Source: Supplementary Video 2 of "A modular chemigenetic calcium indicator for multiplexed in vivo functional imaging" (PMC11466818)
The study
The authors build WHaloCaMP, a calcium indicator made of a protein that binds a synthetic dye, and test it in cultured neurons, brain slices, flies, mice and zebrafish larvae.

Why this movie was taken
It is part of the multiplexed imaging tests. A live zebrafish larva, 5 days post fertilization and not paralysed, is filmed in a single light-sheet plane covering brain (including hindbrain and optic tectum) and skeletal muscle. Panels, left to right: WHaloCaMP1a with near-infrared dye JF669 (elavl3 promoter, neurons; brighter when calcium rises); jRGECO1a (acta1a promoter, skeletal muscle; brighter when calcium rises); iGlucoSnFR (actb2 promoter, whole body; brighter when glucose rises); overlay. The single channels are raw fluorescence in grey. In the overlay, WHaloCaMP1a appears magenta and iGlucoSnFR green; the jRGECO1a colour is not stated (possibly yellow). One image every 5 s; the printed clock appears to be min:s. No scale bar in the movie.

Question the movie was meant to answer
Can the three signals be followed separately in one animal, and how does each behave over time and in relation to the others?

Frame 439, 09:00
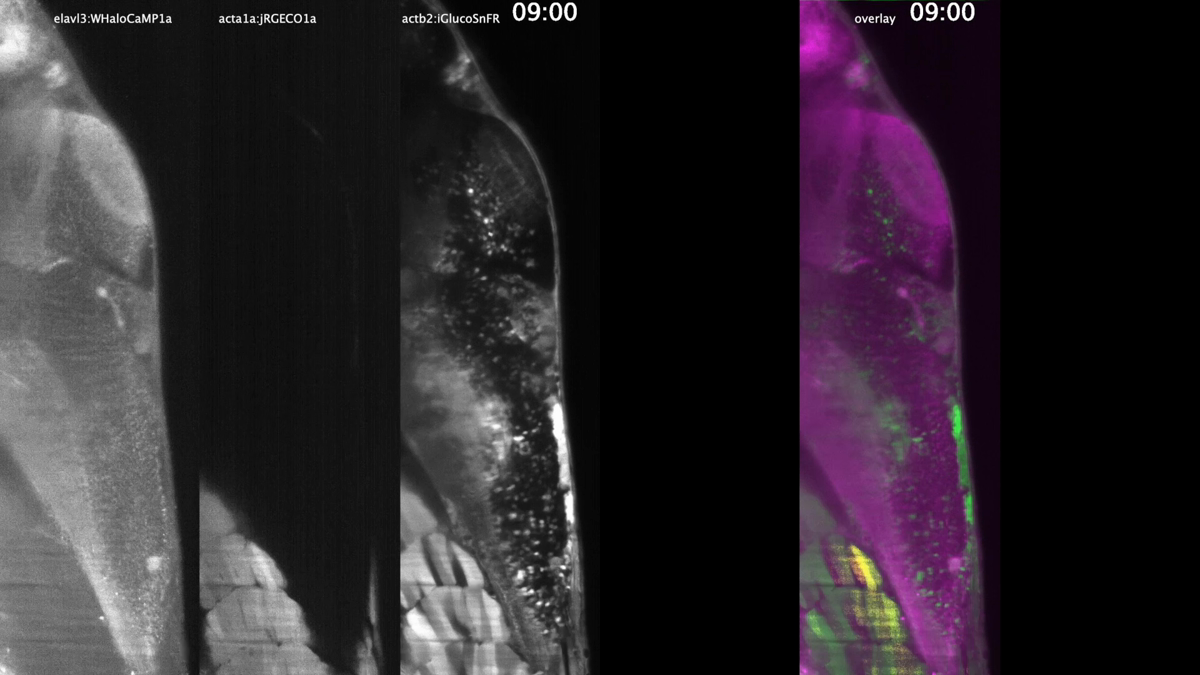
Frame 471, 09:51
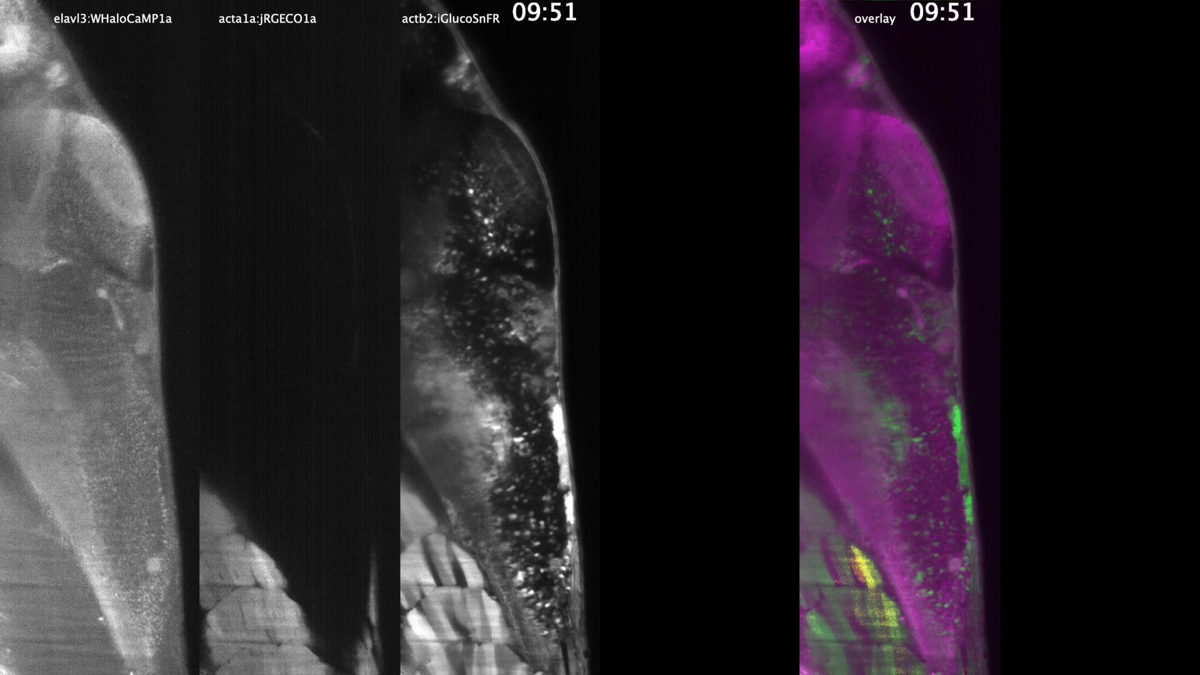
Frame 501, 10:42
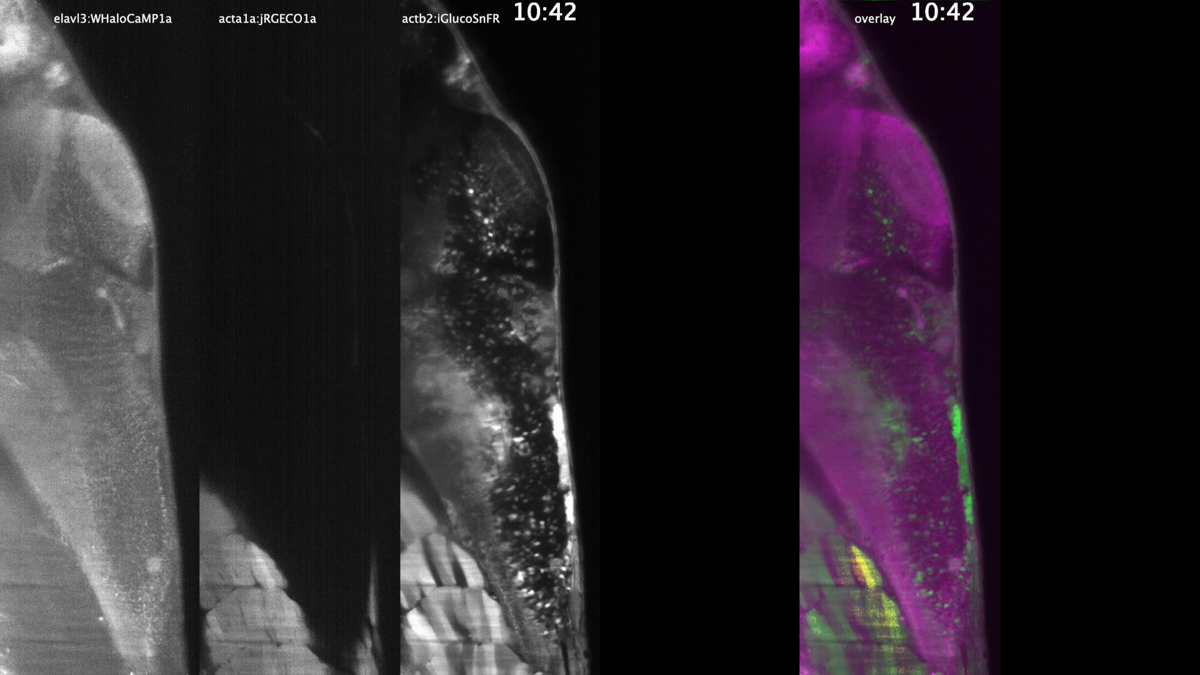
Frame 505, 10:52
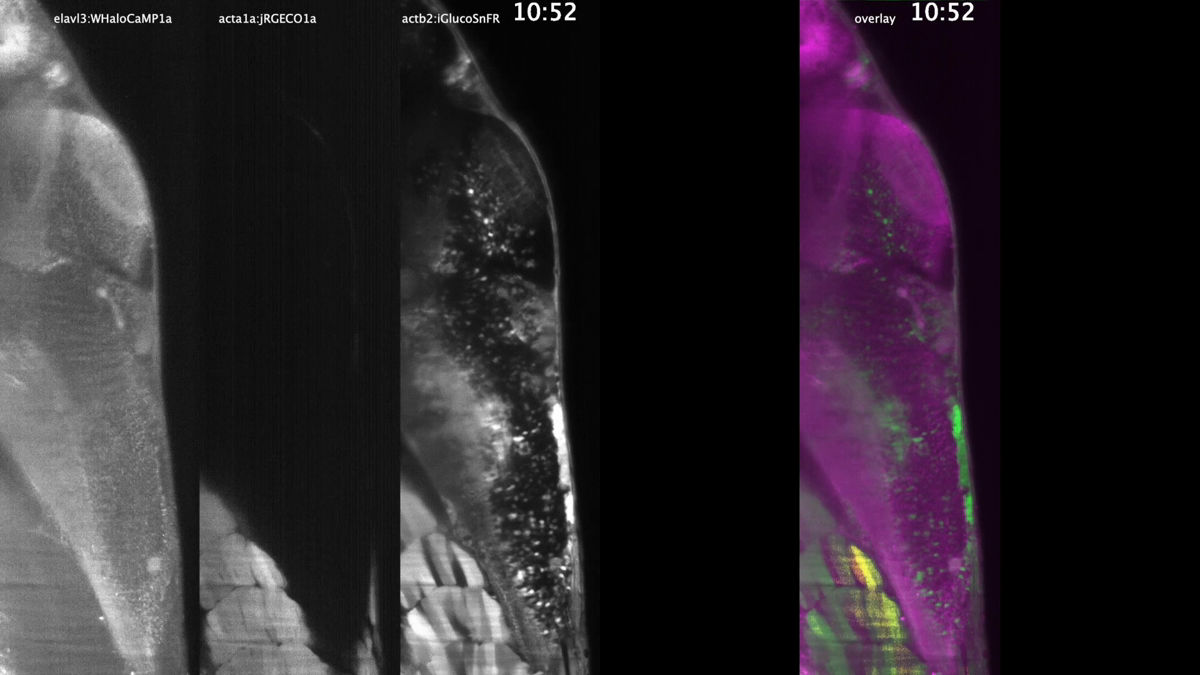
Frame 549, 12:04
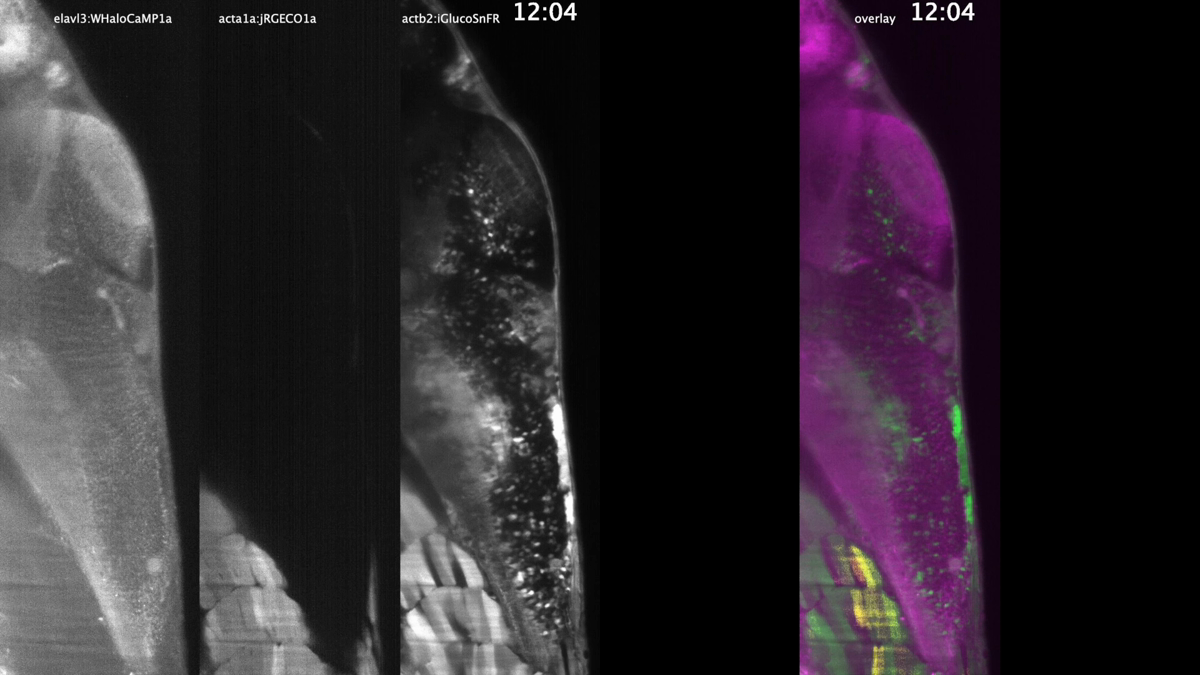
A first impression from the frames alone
Two distant neuronal sites light up together, late and slowly, after only three of twelve motor efforts. After the efforts at 08:55, 12:09 and 14:47 both sites are about 10 to 17% up in the image where the broad hindbrain rise is already fading (09:00, 12:14, 15:02), and they fade together over 10 to 20 s. They hardly respond to the other efforts, although the broad hindbrain rise is similar at 09:56 and 10:47. iGlucoSnFR at these sites does not rise, so a shift of the imaging plane is unlikely. Pairing, selectivity, lateness and slow fall suggest a shared modulatory or feedback input rather than the motor command itself. In other work, larvae whose swimming fails to move them recruit noradrenergic neurons of the dorsal medulla, and the locus coeruleus lies in the anterior hindbrain. My guess is that these sites are noradrenergic or area-postrema-related cells or neuropil, engaged because the mounted fish struggles without effect. Vagal or other movement feedback is an alternative, and elavl3 cannot identify the cells.

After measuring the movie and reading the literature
Two distant brain spots answer only some struggles
In one mounted baby zebrafish, a small patch at the back of the hindbrain and a spot about 0.3 mm further forward brightened together after three of twelve struggles and hardly at all after the other nine; which cells these are, and why only three, is not known.

The tests that would name these cells or the cause could not be run: there is no marker, no second fish, no movie of an unparalysed animal besides this one, and images come only every 5 s. What follows is one fish and three events.

When a larva held in agarose struggles, its hindbrain and muscle light up together, as the source paper reports. Two small neuronal sites follow a different rule. One is a compact patch about 15 µm wide near the dorsal surface of the caudal hindbrain; the other is a spot behind the tectum, about 290 µm further forward. After registration both rose by 15-24% in the frame following 3 of 12 efforts, and by at most 4.6% after the other 9, against noise of about 0.7%. The peak came when the broad hindbrain rise had largely faded. A faint dorsal column and a second focus joined in the same three efforts, and no other triple of efforts gives a comparable map. The observation therefore holds and is larger than first stated. Outside these three events the two sites do not covary, and the spot has a small immediate rise in many efforts.

Movement is the main worry. The three strong efforts are exactly the three that left the head most displaced one frame later, and green at the patch falls slightly then. Against an artefact, similar or larger shifts in movement frames of other efforts change the patch by at most 5%, quiet drift has no effect, and neighbouring controls are flat. No weak effort matches displacement and delay together, so I keep 8% for artefact.

Identity is inferred. I favour an ascending viscerosensory pathway from area postrema or dorsal vagal complex to the parabrachial/secondary gustatory region, at about 42%. A 2026 zebrafish study found these regions responding to gut glucose with shared variability within them. The spot's lead in all three events does not fit a simple caudal-to-rostral relay. The noradrenergic-futility idea remains open at about 27%: medullary noradrenergic neurons encode futile swimming and promote passivity, and two of the three strong efforts precede the longest pauses in the movie (times), though the third does not.

The source paper plots only a tectal and a broad hindbrain region. No other movie can test the pair; the nearly silent isthmic bar in paralysed fish is weak evidence. What may be new is the link to a minority of spontaneous struggles. The decisive test is faster volumetric imaging with th1 and vagal markers, with and without paralysis or vagal section.

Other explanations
1. Noradrenergic NE-MO plus locus coeruleus, futility (first reader), about 27%. For: NE-MO encodes futility, and passivity lasting tens of seconds follows struggle-like swims (PMC12265949); NE-MO and LC carry swim-related signals (PMC13104814). From the event times of a check, pauses after the strong efforts are 12, 31 and at least 25 frames (61, 158 and at least 127 s) against 8-21 frames in the other nine: two of three are the longest pauses in the movie (exact rank p about 0.05 one-sided, computed by hand, post hoc; last interval is cut by the end of the film). Against: one of three strong efforts has an ordinary pause; all twelve were equally ineffective; sites look like compact neuropil; no marker.

2. Other feedback or corollary discharge (vestibular, lateral line, spinal, cerebellar commissure), about 20%. For: follows movement. Against: no simple scaling with muscle signal: effort 56 has the highest muscle value (201) and a 1.2% patch response, effort 105 one of the lowest (130) and the largest response. Muscle is sampled at another moment of the 5 s cycle, so this is not decisive.

3. Movement or focus artefact, about 8%. For: leftover displacement separates 3 of 3 strong from 9 of 9 weak efforts; green at the patch falls (about 2% at t=106, roughly 6-8% around the other two by the plotted trace), so the plane did shift somewhat. Against: quiet drift (about -1 to +1 px) gives -0.05% per px; movement frames of other efforts at 1.2-2.7 px show only -0.8 to 4.7% in the patch, and at 3.9-4.6 px -3.9 to -5.2%; nearby control hindbrain and tail stay at -1.5 to 3.2%; green falls while far-red rises; two distant sites and a column rise together. No weak effort matches the same displacement at the same delay.

4. Chance coincidence or slow drift of state over time, under 5%. Identical triples have p=1/220 if sites were independent, but the sites were chosen after looking, and all three events are late in the movie.

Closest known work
Nearest: PMC13583002 (opened in passages; 2026): larval zebrafish whole-brain imaging with gut and vascular nutrient uncaging; area postrema, parabrachial and nodose respond, with heightened noise correlations within dorsal vagal complex and parabrachial cells. Same: candidate regions and shared variability. Left as new: association with a minority (3 of 12) of spontaneous struggles, if the regions are the same, which is untested.

PMC13104814 (opened in passages; preprint): noradrenergic NTS neurons combine swim efference copy with hypoxia; LC moderate; AP little or no change. Same: dorsal medulla tied to swimming and body state. Differs: hypoxia, identified cells, no such pair in the passages.

PMC12265949 (opened in passages): NE-MO, futility, struggle then passivity. Same: struggle-related medulla followed by pauses. Differs: virtual reality, identified cells, no such pair in the passages.

PMC6134141 (opened in passages): hindbrain mapping during swimming; obvious struggles excluded.

PMC12889612 (opened in passages): futility-induced state changes; no matching pair in the passages.

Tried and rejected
Display saturation: registered values at both sites stay at or below 229 in the three frames. Repeated frames: three file frames per time point were merged. Local ring, tail, tectum and control hindbrain do not share the large response; the bright dorsal nucleus at (143,345) does respond (3.6-4.3%) but also in the weak efforts (1.3-3.6%), so it is not selective. Continuous coupling of the pair: not found in weak efforts or quiet frames. Scaling with muscle: not found. Broad hindbrain size: patch r=0.53 with the movement-frame rise (p=0.08), so a partial dependence on effort size is not excluded. A check gave no output and was replaced by a check. Video 1 seed map was dominated by nearby signal.

